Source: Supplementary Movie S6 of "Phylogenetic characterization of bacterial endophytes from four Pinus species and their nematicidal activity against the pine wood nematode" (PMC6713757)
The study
The authors isolate bacteria living inside the needles, stems and roots of four pine species in Korea, make ethyl acetate extracts of their cultures, and test in vitro whether these affect eggs, L3/L4 juveniles and adults of the pine wood nematode Bursaphelenchus xylophilus.

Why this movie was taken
It is control 1 (water only, no extract, solvent or nematicide) of the L3/L4 juvenile test, to be compared with solvent (3% DMSO in methanol), abamectin and bacterial extract treatments. It belongs to the 24 h time point. Juveniles were grown on the fungus Botrytis cinerea for 5 days, washed and placed in 96-well plates, about 100 per well in the assay. Single greyscale panel, no fluorescent marker; the paper names an iRiS digital cell imaging system for viewing nematodes. The printed clock runs from 00:00 to 00:06 s over 7 frames, so about 1 s apart. No scale bar is visible in the frames shown; the paper gives an average L3/L4 length of 208 µm.

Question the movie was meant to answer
What is the condition of L3/L4 juveniles after 24 h in water, judged by their posture and any movement over a few seconds?

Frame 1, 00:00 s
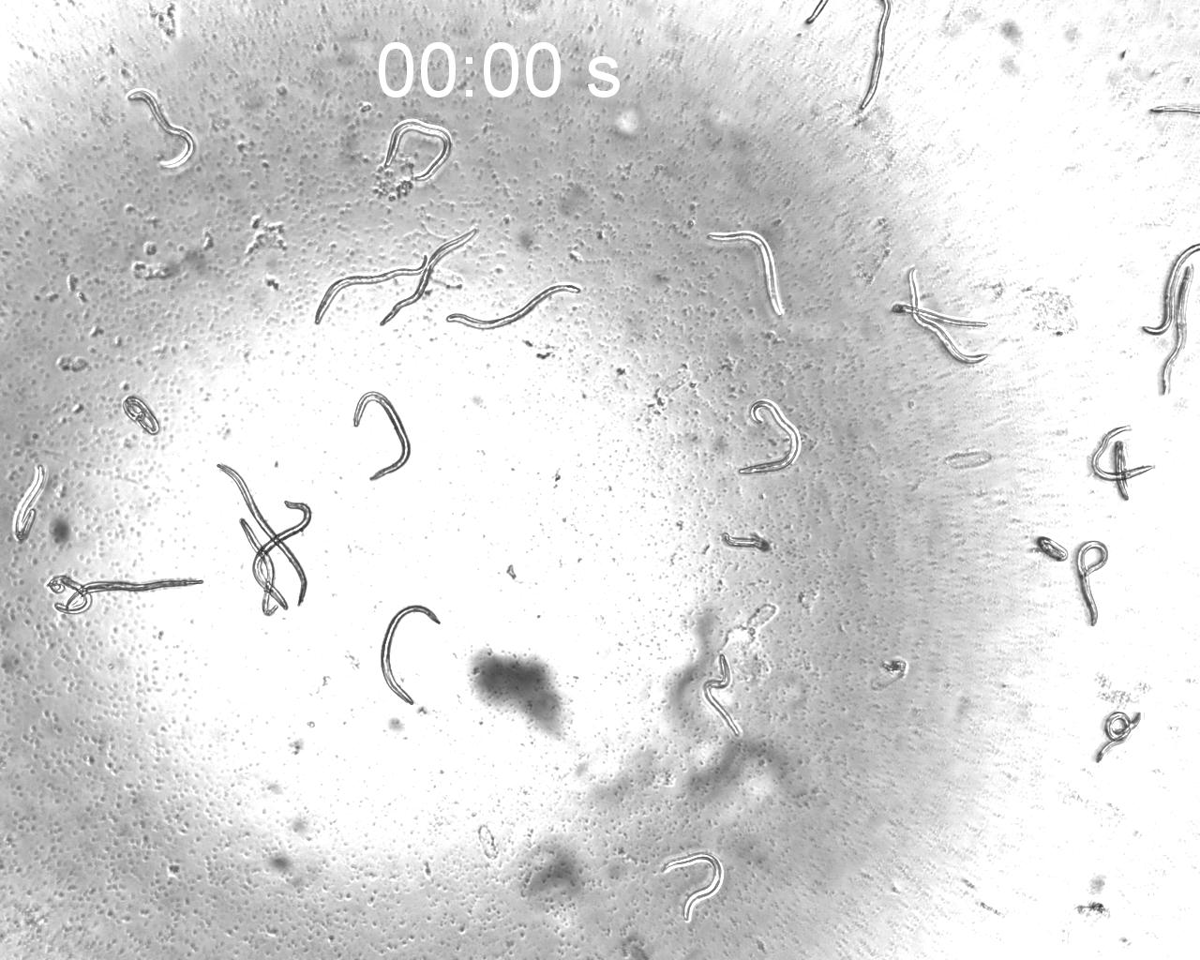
These are L3/L4 juveniles of the pine wood nematode, lying in water with no food after 24 h and presumably living on stored lipid. Each is a fluid-filled tube under pressure, wrapped in an elastic cuticle and lined by longitudinal dorsal and ventral muscles. In well-studied nematodes, cholinergic motor neurons contract one side while GABAergic neurons help the other relax [PMC7986531], and alternating this along the body sends bends from one end to the other. The cuticle and internal pressure restore the shape. Posture therefore reports neuromuscular state, though imperfectly: the comparison drug abamectin opens glutamate-gated chloride channels and paralyses nematodes [PMC5533787]. Pine wood nematodes are usually scored dead when straight and motionless [PMC4941398], but dying ones can also stiffen as J or C shapes [PMC12470252].

Here most juveniles are bent, in arcs, hooks, shallow S-shapes and closed loops, and several cross or tangle with neighbours. The shapes differ from worm to worm, as expected if each animal is caught at a different phase of its own bending. Their outlines are smooth and unbroken, so the cuticle appears intact and the bodies turgid. A few small, tightly folded oval forms may be eggs or coiled juveniles. This suggests living animals, but a bend can also be held passively; the next seconds must show whether muscles are working.

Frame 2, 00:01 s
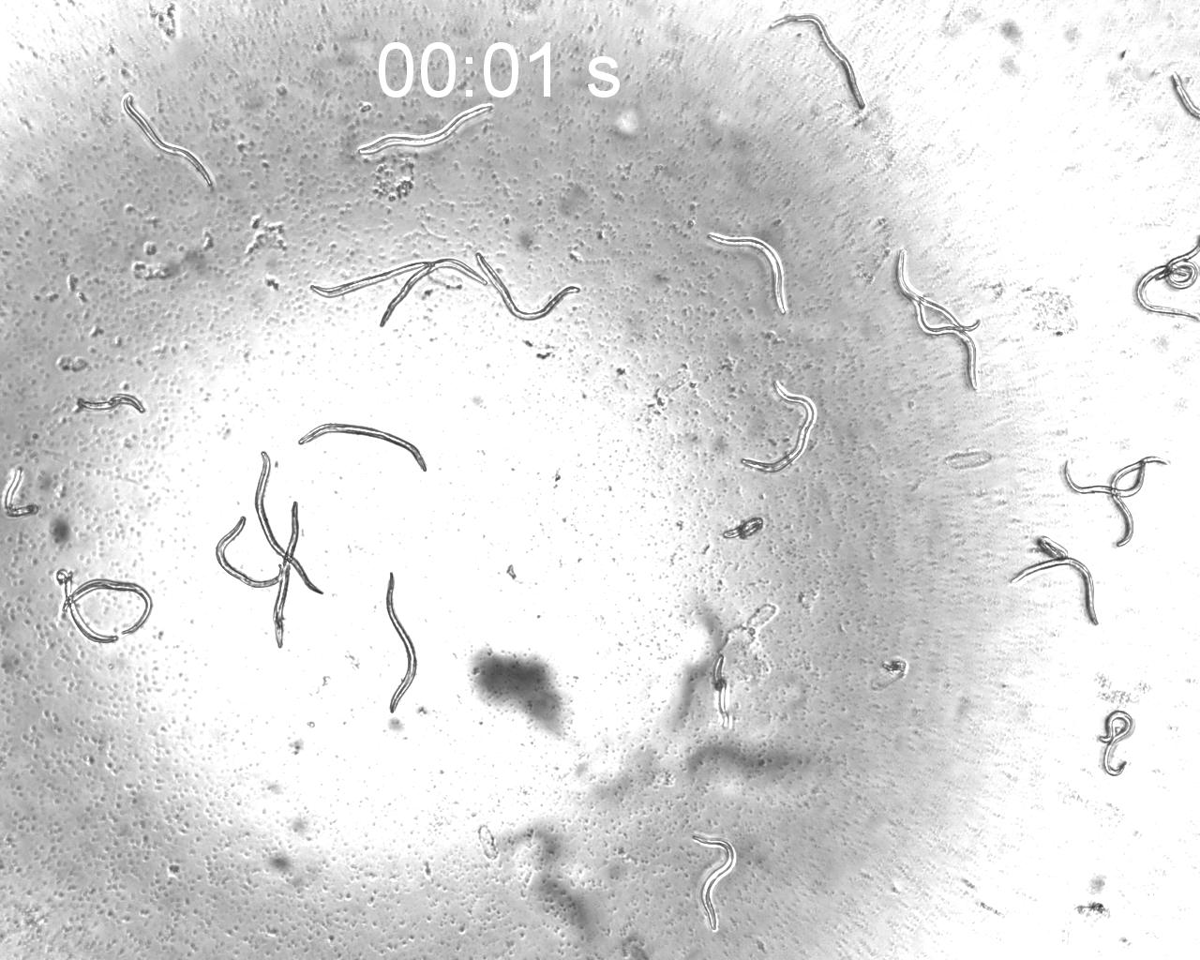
The juveniles are actively bending, so after 24 h in water their nerves and muscles still work. Within about a second, one C-shaped animal near the middle has become a shallow S, a hooked neighbour has opened into a low arch, a closed loop has unfolded into a gentle wave, and a nearly straight juvenile has curled into a ring. Reversing curvature along one body requires muscle to shorten on one side and lengthen on the other. Flow cannot explain it, because nearby particles stayed in place.

Most animals reshaped with little net travel, as in thrashing, but one-second sampling may skip whole strokes, so beat rate and wave direction cannot be read. One above the centre kept one end in place while the rest of its body swung, so some may be anchored. One juvenile on the right half kept almost the same bend, perhaps resting or caught at a similar phase.

One tightly folded form opened into a short, wavy body, so it was a folded juvenile rather than an egg. Inside a dark oval on the right, by contrast, the contents shifted while the shell stayed put, so it is probably an egg with a moving embryo or unhatched juvenile inside. A few pale ovals did not change and could be empty shells.

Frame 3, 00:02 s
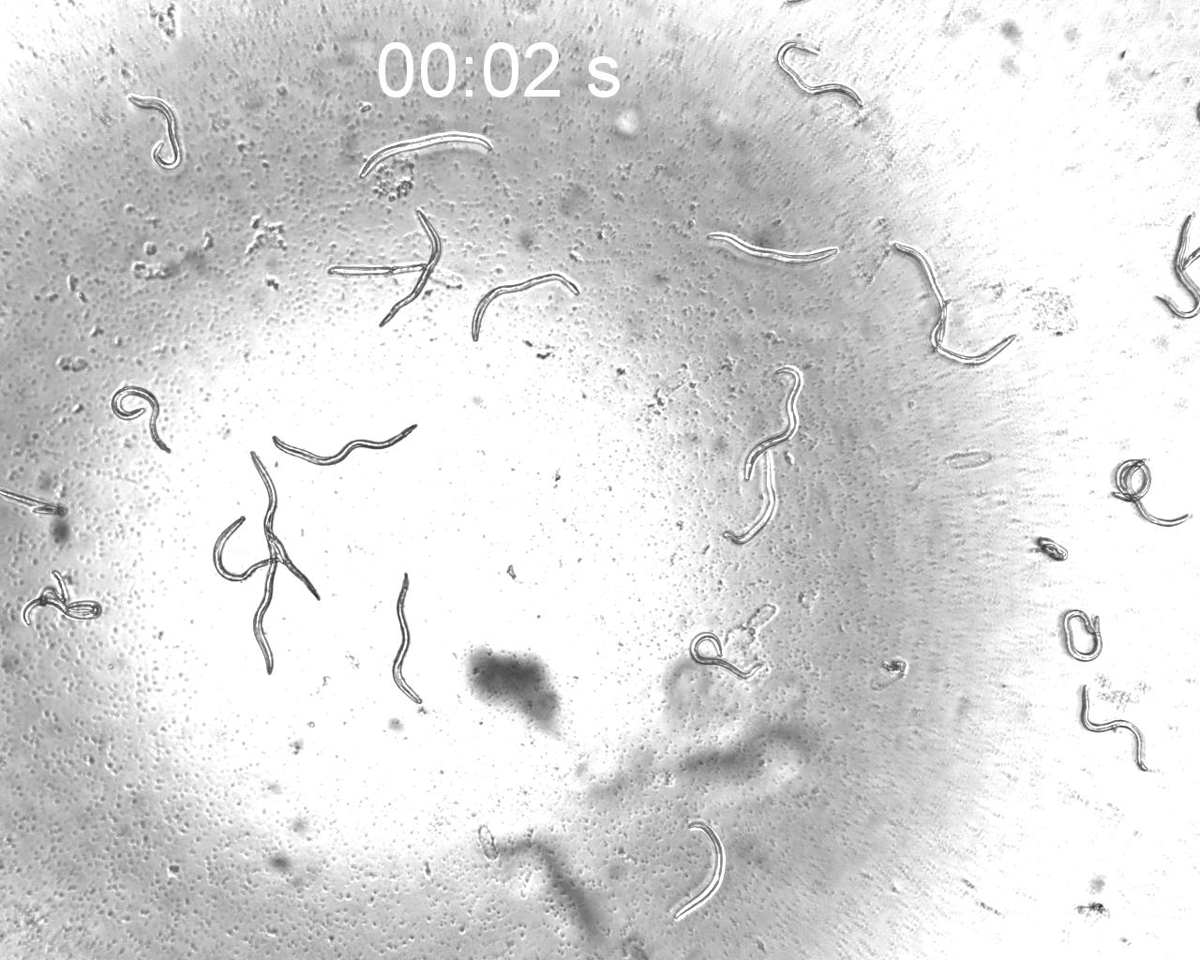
The juveniles keep bending through a second interval, so the activity is sustained rather than a single twitch. The muscles can drive deep bends in both directions: an arched animal near the middle now carries several shallow alternating bends, a C-shaped one on the right has become an S, a looped one has opened into a Z, and an arched one has closed into a ring. Alternating bends along one body fit dorsal and ventral muscles contracting out of phase. Most animals still gain little ground, and small particles and pale ovals stay put.

Two tightly folded forms have opened into juveniles about as long as their neighbours, so compact shapes can be full-sized animals momentarily coiled or seen partly end-on. The dark oval once touching the arched worm kept its outline as that worm moved away, but the folded form inside it rearranged again, which supports an egg with a live occupant. In the tangle left of centre, one hooked animal barely changed while another shifted its free end, so contact may restrain some. Blurred, reshaping shadows are probably juveniles swimming out of focus.

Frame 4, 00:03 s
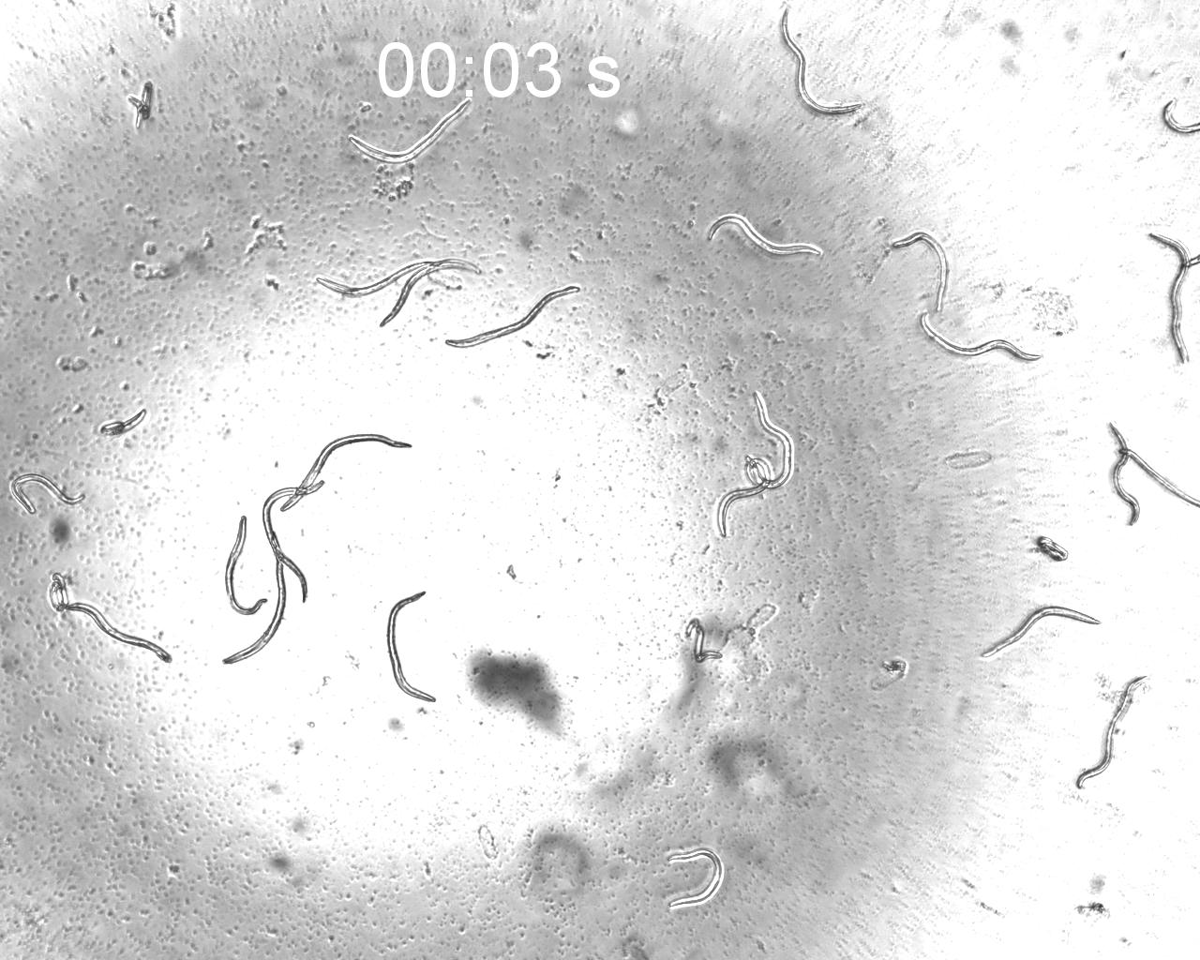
The juveniles are still driving large bends in both directions, three seconds running. An arched animal near the top has reversed its curvature end to end, which needs the shortened and lengthened muscle sides to swap roles within a second. To the right, a closed ring has opened into a low arch, and the S-shaped juvenile below it has almost straightened. Straightness here is therefore a passing phase of the stroke, not the held rigidity of paralysis; it takes repeated frames to tell them apart.

Two hooked juveniles on the left have folded into short, compact forms, the reverse of the earlier unfolding. Some of that shortening may be bending toward or away from the viewer. Inside the dark oval on the right the folded form has turned again, keeping an egg with a live occupant likely.

In the left tangle, the hooked animal that barely moved before has now opened into a narrow J. Its inner end swung clear of its neighbours, so contact was not holding it fast, but its outer end has stayed in the same spot since the start and may be anchored.

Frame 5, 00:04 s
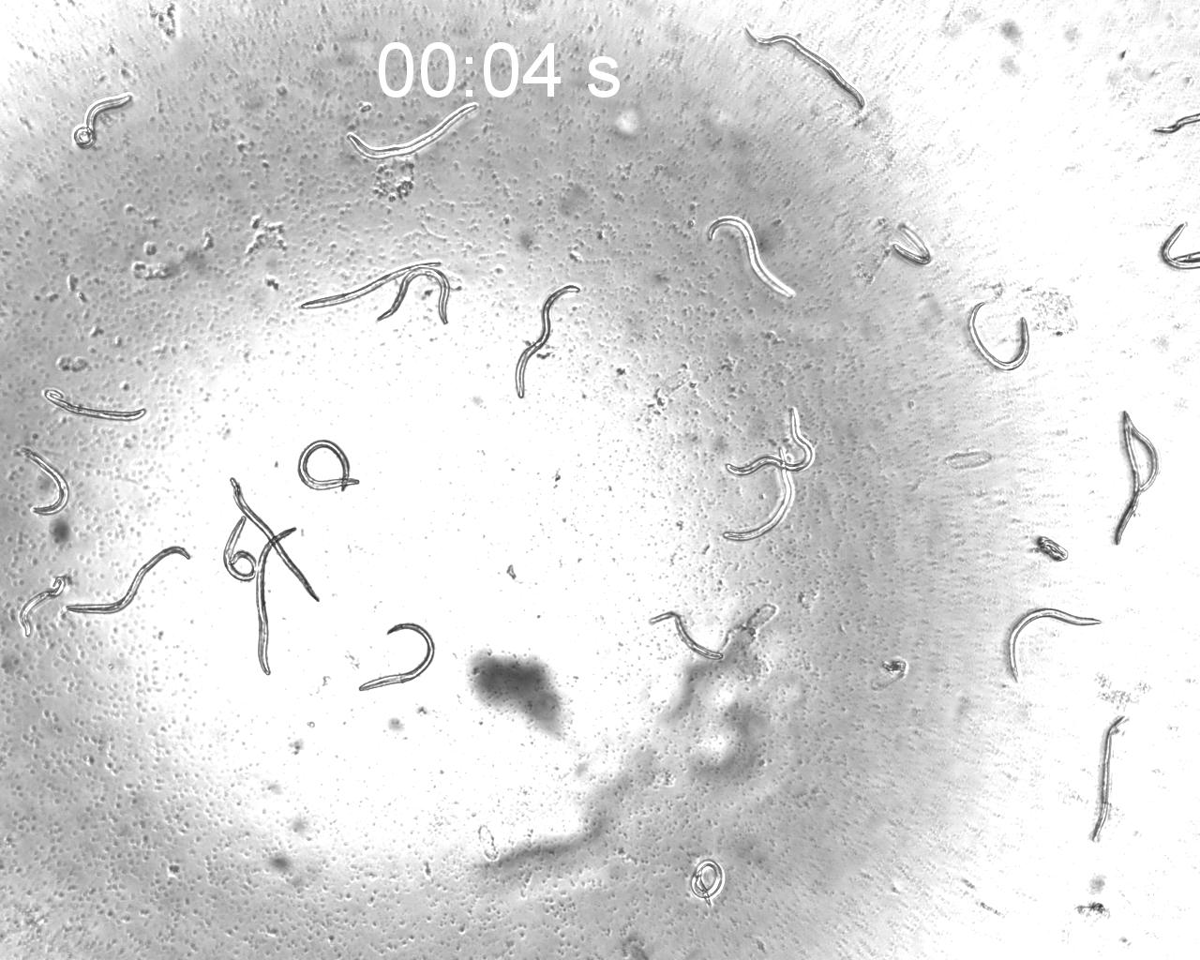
The juveniles are now bending into full loops, so 24 h in water has not visibly weakened their muscles. The C-shaped animal below the tangle has reversed into an opposite-facing hook, while the arched one above it has closed into a ring. By rough geometry, that ring shortens its inner side by about a sixth and stretches the outer side as much. The anchored animal in the tangle has closed a still tighter loop, needing about a quarter, so the wider ring is well within the body's range. Both need a supple cuticle and one side relaxing as the other contracts.

Of the two compact forms on the left, one has straightened out and the other has opened in part, with one end still coiled, so folding was part of their stroke, not a collapse. The near-straight juvenile at lower right is straighter still but has shifted, so it is not lying inert. One arched animal near the top kept its bend, either pausing or caught at the same phase. The blurred shadows have reshaped into a long wave, supporting out-of-focus swimmers. The pale ovals remain still, while the contents of the dark one keep shifting.

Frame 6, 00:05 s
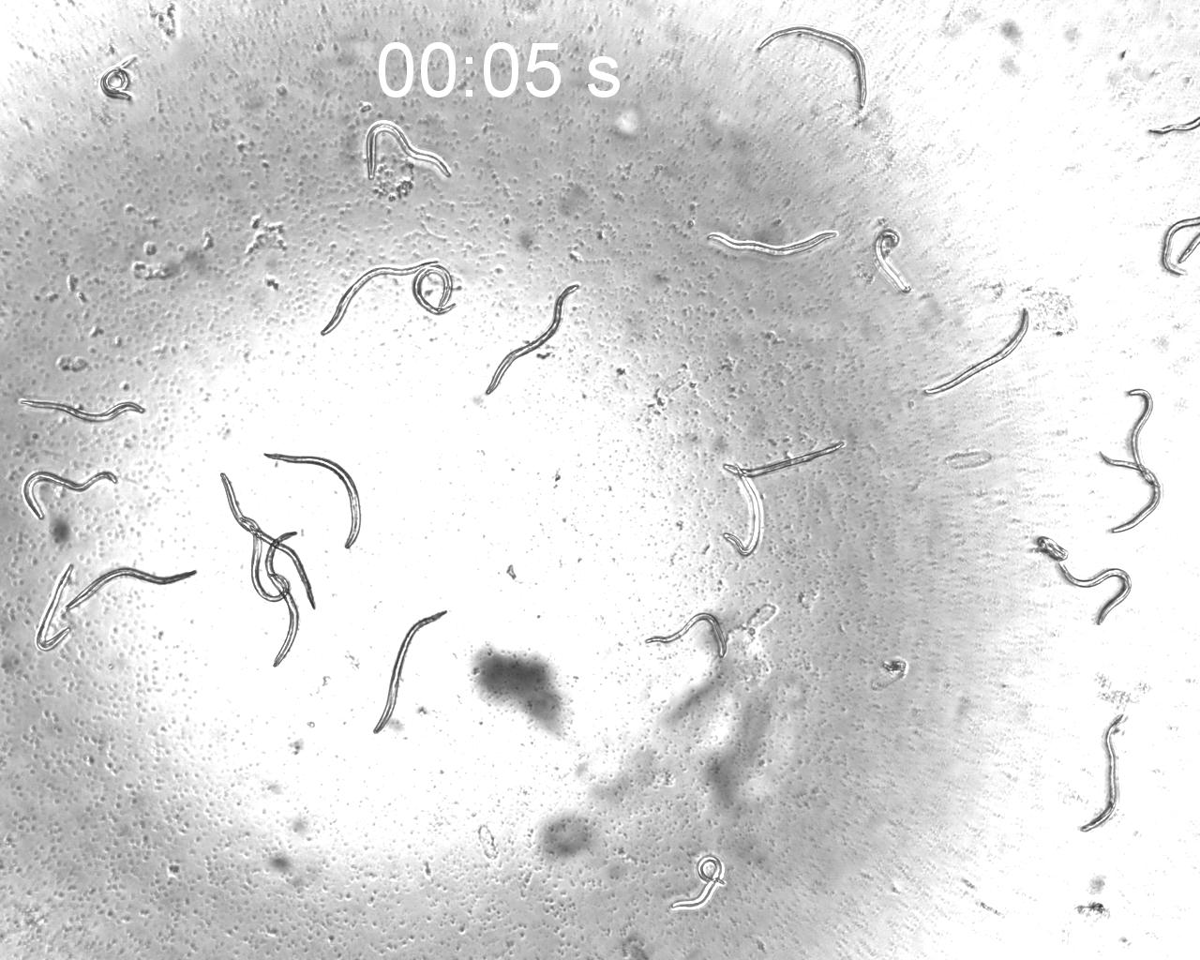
The juveniles are releasing deep bends as readily as they form them. The tight ring above the tangle has opened into a broad arc, and the C-shaped animal below has relaxed into a shallow S. Opening alone could be partly passive, as the pressurised body and elastic cuticle recoil once the inner-side muscle lets go. Other animals show active work: the arched juvenile near the top that held its bend last second has reversed into a deep arch, so it was pausing or caught at a matching phase, not locked.

A coiled form at the bottom has uncoiled one end while the other stays looped, so different body regions can bend separately. The near-straight juvenile at lower right has bowed while one end stayed almost fixed; it is mobile, but bends less than its neighbours and may be resting or lightly stuck. One out-of-focus shadow has compacted into a round blur, probably a swimmer curling or turning end-on.

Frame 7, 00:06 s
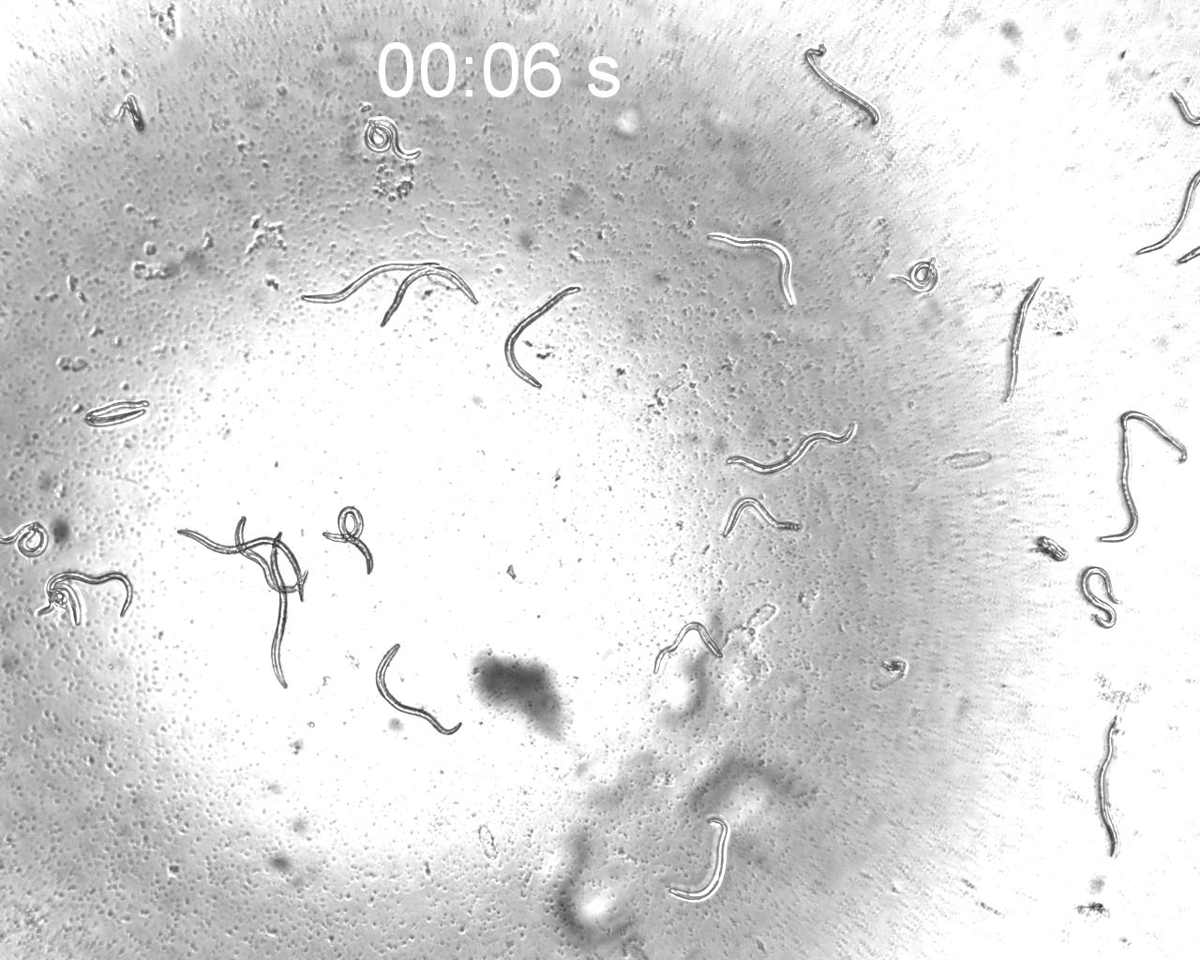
The juveniles are contracting again straight after relaxing, which elastic recoil alone cannot do. The animal beside the tangle went from ring to broad arc and now back to a tight loop with crossed ends, while its neighbour below bent from a shallow S into a deep hook. Repeated bending within two seconds implies that their motor circuits and muscle energy supply, probably fuelled by stored lipid, still work.

The near-straight juvenile at lower right has reversed its slight bow while one end again stayed almost fixed. It was tightly coiled at the start, so its recent gentle bending is a quieter spell, perhaps with one end lightly anchored, rather than weakness. The coiled form at the bottom has opened into a hook, and the round out-of-focus blur into a U, supporting a curled swimmer. The folded form inside the dark oval has shifted once more, as expected of a live egg, while the pale ovals remain unchanged.

After 24 h in water, then, nearly all the clearly visible juveniles are alive and mobile. Lasting stillness under treatment would not be explained by water or starvation alone, though solvent effects need their own control.

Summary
Each L3/L4 juvenile is a pressurised tube: longitudinal muscles contract on one side and relax on the other, and cuticle and internal pressure help restore the shape. In other nematodes, excitatory and inhibitory motor neurons alternate this along the body [PMC7986531]. At 00:00 s the animals held different bends, as expected of independently moving worms. From 00:01 to 00:03 s they reversed curvature, coiled, uncoiled and carried several bends at once, while nearby particles stayed put, so muscle rather than flow was acting. From 00:04 to 00:06 s the animal beside the tangle went from ring to broad arc and back to a loop, so contraction resumed after relaxation. Most animals gained little ground, several because one end stayed in place. Activity varied within an animal: the lower-right juvenile went from coiled to Z-shaped to gently bending. Ongoing movement implies a working energy supply, probably stored lipid.

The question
After 24 h in water, nearly all the clearly visible juveniles are alive and mobile, with smooth outlines, varied bent postures and repeated active bending. The movie answers this clearly for movement. The still at 00:00 s suggests it, 00:01 to 00:03 s establish it, and 00:05 to 00:06 s show renewed contraction. Straight bodies appear only in passing. In the matching abamectin movie, most juveniles hold the same straight or shallowly arched posture throughout; about 0.2% of the image changes strongly each second there, against about 4% here and in the solvent control.

It answers only partly for overall condition. The field holds roughly thirty worms, some crossed, out of focus or leaving the edge, so no survival percentage follows from it. One-second sampling hides beat rate, and there is no earlier time point to reveal mild weakening. Stage cannot be verified without a scale bar; if the magnification matches the sibling juvenile movies, measured worms are about 220 to 260 µm long, near the paper's average.

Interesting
Many juveniles pivot about one end. At least five, including one above the centre, three farther right and one in the tangle, keep an end within about a body width of the same place from 00:00 to 00:06 s while the body swings. I am confident of the fixed ends, but unsure of the cause: sticky surface secretions or debris could anchor them. Higher magnification would identify head or tail; a non-stick coating or gentle flow would test adhesion.

The tangle left of centre persists throughout although its members move. One member's fixed end may help keep it there; the others may adhere, attract one another or merely be slow to separate. Long tracking at several densities, compared with simulated chance encounters, would help.

The dark oval on the right is probably a live egg. Its shell stays put while a folded form inside rearranges every second, as in the paper's water-treated egg movie; at the sibling scale it is about 50 µm long, like those eggs. The pale ovals never change and may be empty shells, though debris is possible. Eggs carried over with the juveniles could hatch in the well, which would matter for counts; following this one to hatching would tell.

